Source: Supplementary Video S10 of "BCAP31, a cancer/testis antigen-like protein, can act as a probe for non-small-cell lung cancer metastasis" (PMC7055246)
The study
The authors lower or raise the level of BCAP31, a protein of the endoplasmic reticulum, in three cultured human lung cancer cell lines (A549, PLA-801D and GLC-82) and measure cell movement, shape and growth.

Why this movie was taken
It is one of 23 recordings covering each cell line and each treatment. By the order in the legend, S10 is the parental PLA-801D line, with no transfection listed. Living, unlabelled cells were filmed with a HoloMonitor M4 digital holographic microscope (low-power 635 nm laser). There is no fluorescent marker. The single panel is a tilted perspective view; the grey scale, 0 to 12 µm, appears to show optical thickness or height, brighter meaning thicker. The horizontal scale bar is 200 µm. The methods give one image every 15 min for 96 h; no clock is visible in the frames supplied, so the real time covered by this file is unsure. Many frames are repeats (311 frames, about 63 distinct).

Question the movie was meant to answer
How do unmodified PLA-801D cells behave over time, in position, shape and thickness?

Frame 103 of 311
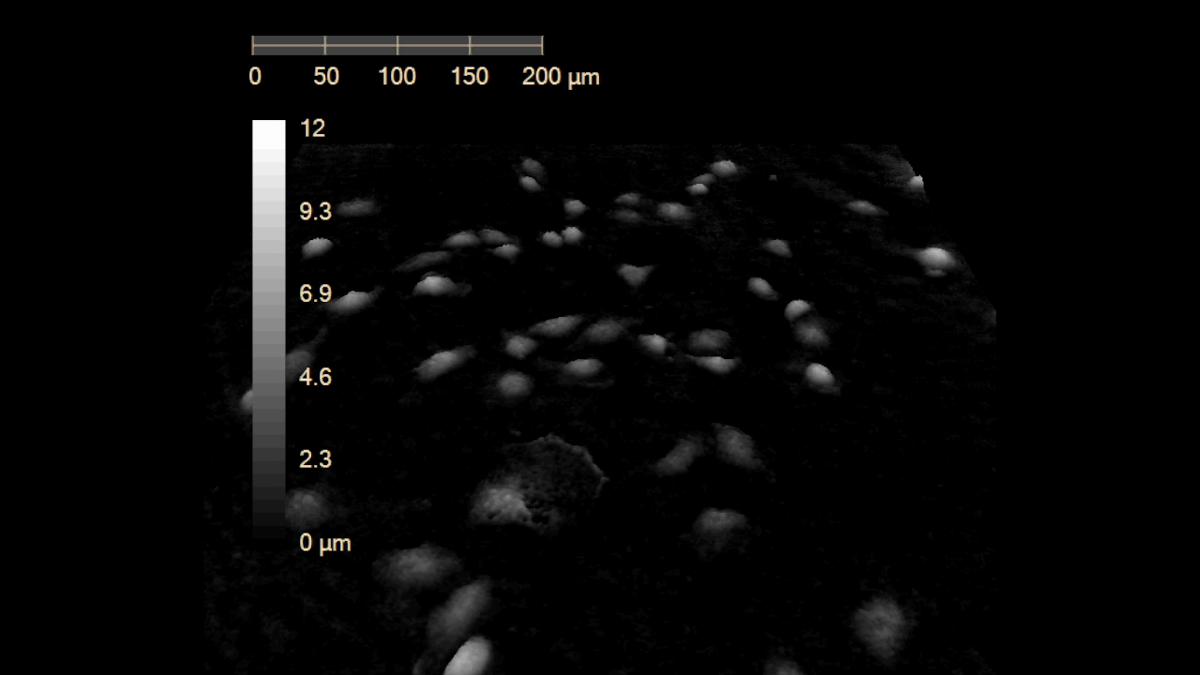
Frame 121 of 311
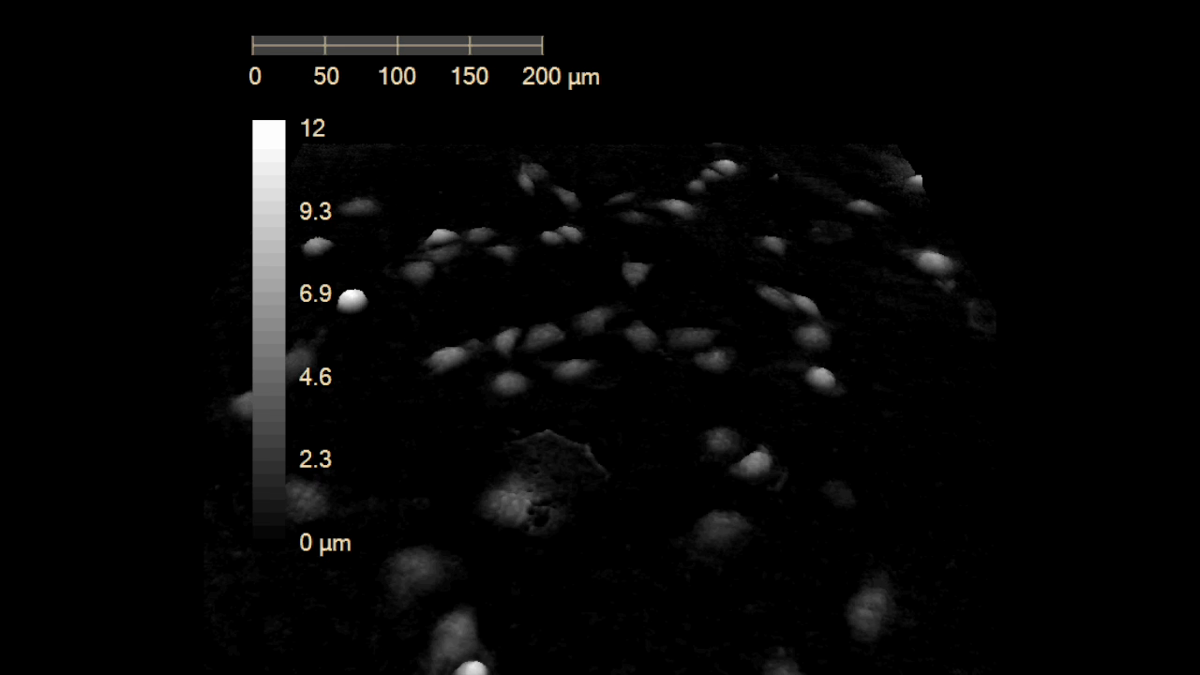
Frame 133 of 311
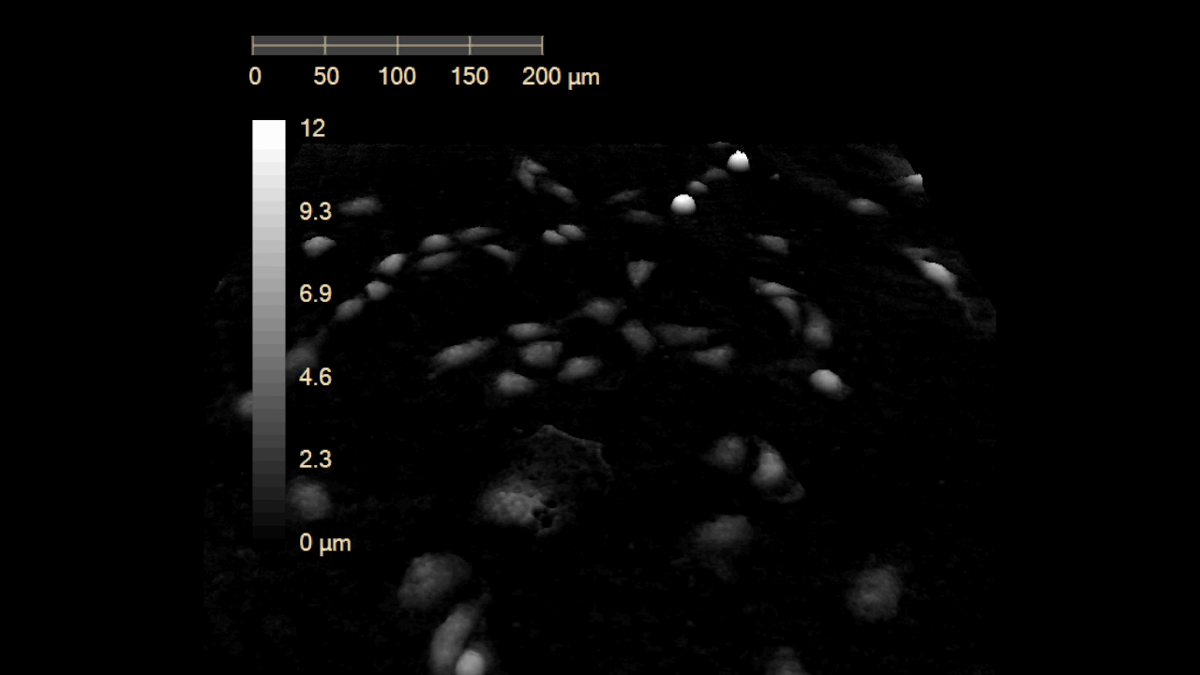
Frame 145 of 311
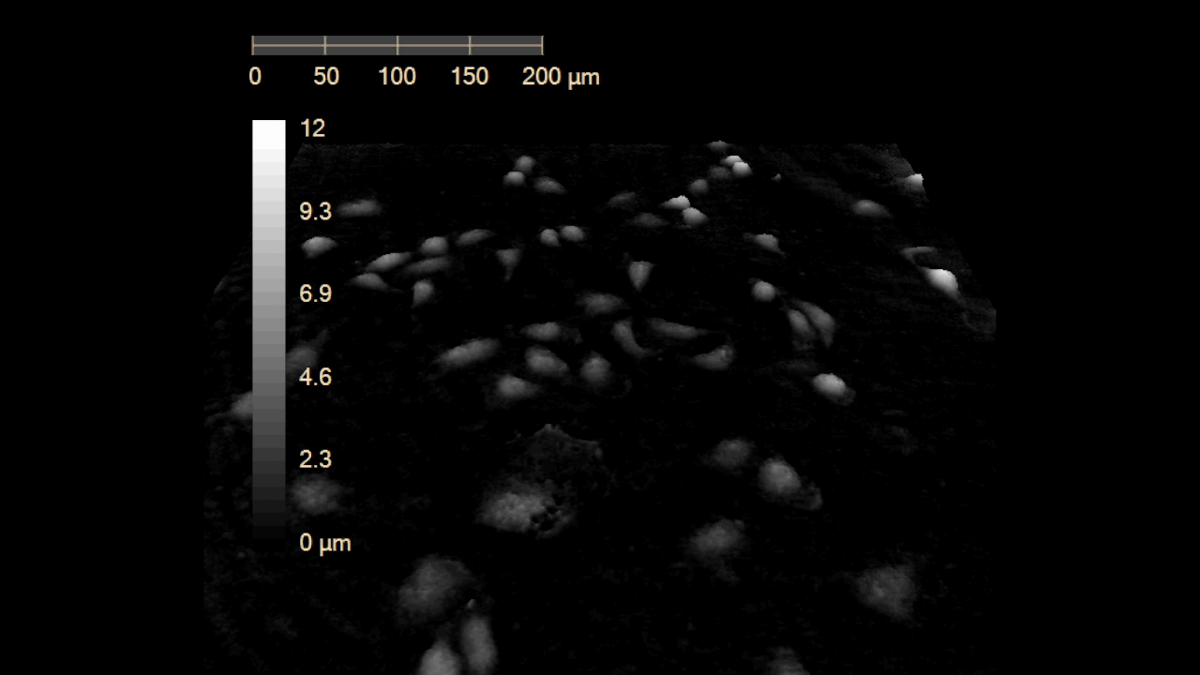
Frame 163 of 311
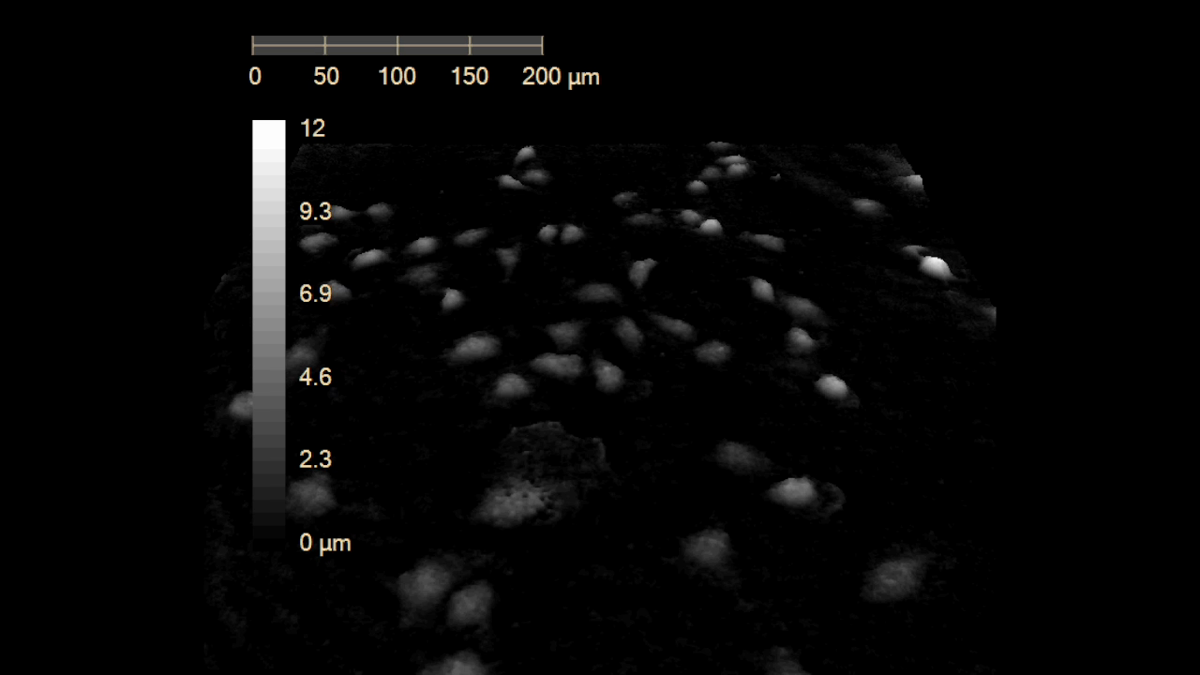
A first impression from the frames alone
A giant cell's lamella travels most of the way round its perimeter, while the thick mass barely moves and tends to lie on the opposite side. Seen: the thin sheet faces the far side (frames 103-205), then the flank away from the height scale (219-228), then the near side (235-254), then the side facing the scale (272-307). The thick mass tends to lie opposite the sheet and shows little net displacement. In neighbouring cells the body usually gathers behind the lamella. Established: protrusions that travel along the perimeter are known in other cells. Inference: protrusion is uncoupled from body translocation here, perhaps because no front stabilises, because several microtubule organising centres compete, or because the near-side adhesions carry too little force. The background mentions no such cell type.

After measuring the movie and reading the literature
One giant cancer cell's leading edge swings round
In one unusually broad lung cancer cell (1 cell, 1 event), the thin leading sheet faced one way for a long time and then swung to a new side about 200 degrees away, while the thick body moved within roughly 25 micrometres.

One very broad cell in the near half of the parental PLA-801D movie turns its leading sheet. This is 1 event in 1 cell; stills of five other PLA-801D movies show no equal.

First, what failed or could not be tested. Uncoupling of front and body is not shown: the best agreement is body motion following the sheet by about four images (r = 0.50), inside a shifted-time null (95th percentile 0.59). The fixed-frame correlation of body position and sheet direction is -0.53, which leans the other way but was given no null. Sizes, nuclei, centrosomes and adhesions cannot be judged without markers, and flat phase maps are not available.

What is seen: the file reduces to 52 distinct images. After correction of the tilt the cell begins ring-like, loses its near side, and faces right, then far-right, through frames 97-205. From 205 to 247 the bright rim slides clockwise in successive images, from about +50 to about -40 degrees. By 283-307 the sheet faces near-left, at about -150. The curve barely changes with assumed camera. The whole turn is just over half the perimeter, less than the first reader's 'most of the way'. In frames 253-277 two rim pieces coexist beside a small neighbour, so the last part may be a new front.

Measurements support real change: the right-flank edge advances from 31 to 55 um, and sheet sectors reach 10-15 grey units against ground below 1.4. One goes against a simple handover: the old far-right sector stays bright (14.9 at 241-252, 6.1 at 265-276). The body had moved into that sector, so the test is confounded. The near-left sector was masked by a neighbour at the critical time, and the final sheet is weak.

The body ends 11 um from its start but spans about 27 um, moving about 17 um toward the earlier front and then about 23 um back toward the new one. A slow body behind a turning front is enough to explain it. Other cells in the field also sit almost still, and thick mass opposite the sheet is expected of any polarised cell.

The source paper's text by keyword and Figs 2 and 3 show only pooled measures; Fig. S2 was judged from its legend only. The nearest opened result is PC-3 cells whose large sheets repeatedly change direction. What remains is one clear, partial example of lamella turning in an unusually broad cell: a new case of a known kind, cause untested.

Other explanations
1. Constant ring seen or hidden by background correction: disfavoured, about 10%. For the rival: the old sector stays bright long after the sweep starts. Against: the right-flank rim advances 31 to 55 um, and sectors change at different times.

2. Separate fronts, not one travelling front: about 50% for f253-277. Near and left rim pieces coexist at f265-277.

3. Contact with the small near-left neighbour (f229-265): 20-30%. Contact is seen about f241-265; cause untested. Its spike may also be mistaken for the giant cell's rim at f253-265.

4. Competing centrosomes or weak near-side adhesions: untestable here.

5. The dark hollow at f31-85 (retraction, vacuole or phase-reconstruction fault): precedes the sweep and does not explain it.

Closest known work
Nearest opened: PMC4484447 (passages). PC-3 cancer cells expressing Synpo2 form very large sheet protrusions that repeatedly change orientation, with more path and unchanged endpoint displacement. Same: large sheet changing direction with little net gain. Differs: induced protein, serum stimulation, new leading edges rather than a measured sideways sweep, no giant cell. Left as new: only a rim followed sideways for about 90 deg in 1 untreated, very broad PLA-801D cell.

PMC6085392 (passages): polyploid giant breast cancer cells migrate slowly but more persistently. Same: slow large cell. Differs: more persistent there; ploidy unknown here.

Not opened, abstracts only: PMC3305346 (shape waves in Dictyostelium), PMC12824319 (giant Dictyostelium cells keep polarity). Fibroblast turning by protrusion pivoting is recalled from memory; searches 29 and 37 did not find it, so it is a lead only.

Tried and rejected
Perspective artefact: rejected within three assumed camera settings. Repeated frames: reduced to 52 images. Constant ring: disfavoured, not excluded. Speeds: not claimed; a crude peak count rises from 46 to 55-59, which suggests about half a day at 15 min per image, not 96 h (inference). Neighbour comparison: tracks too crude, and neighbours' front-to-body coupling was not measured, so no contrast with ordinary cells is claimed. S12: broad faint cells with grid noise, no travelling edge seen.

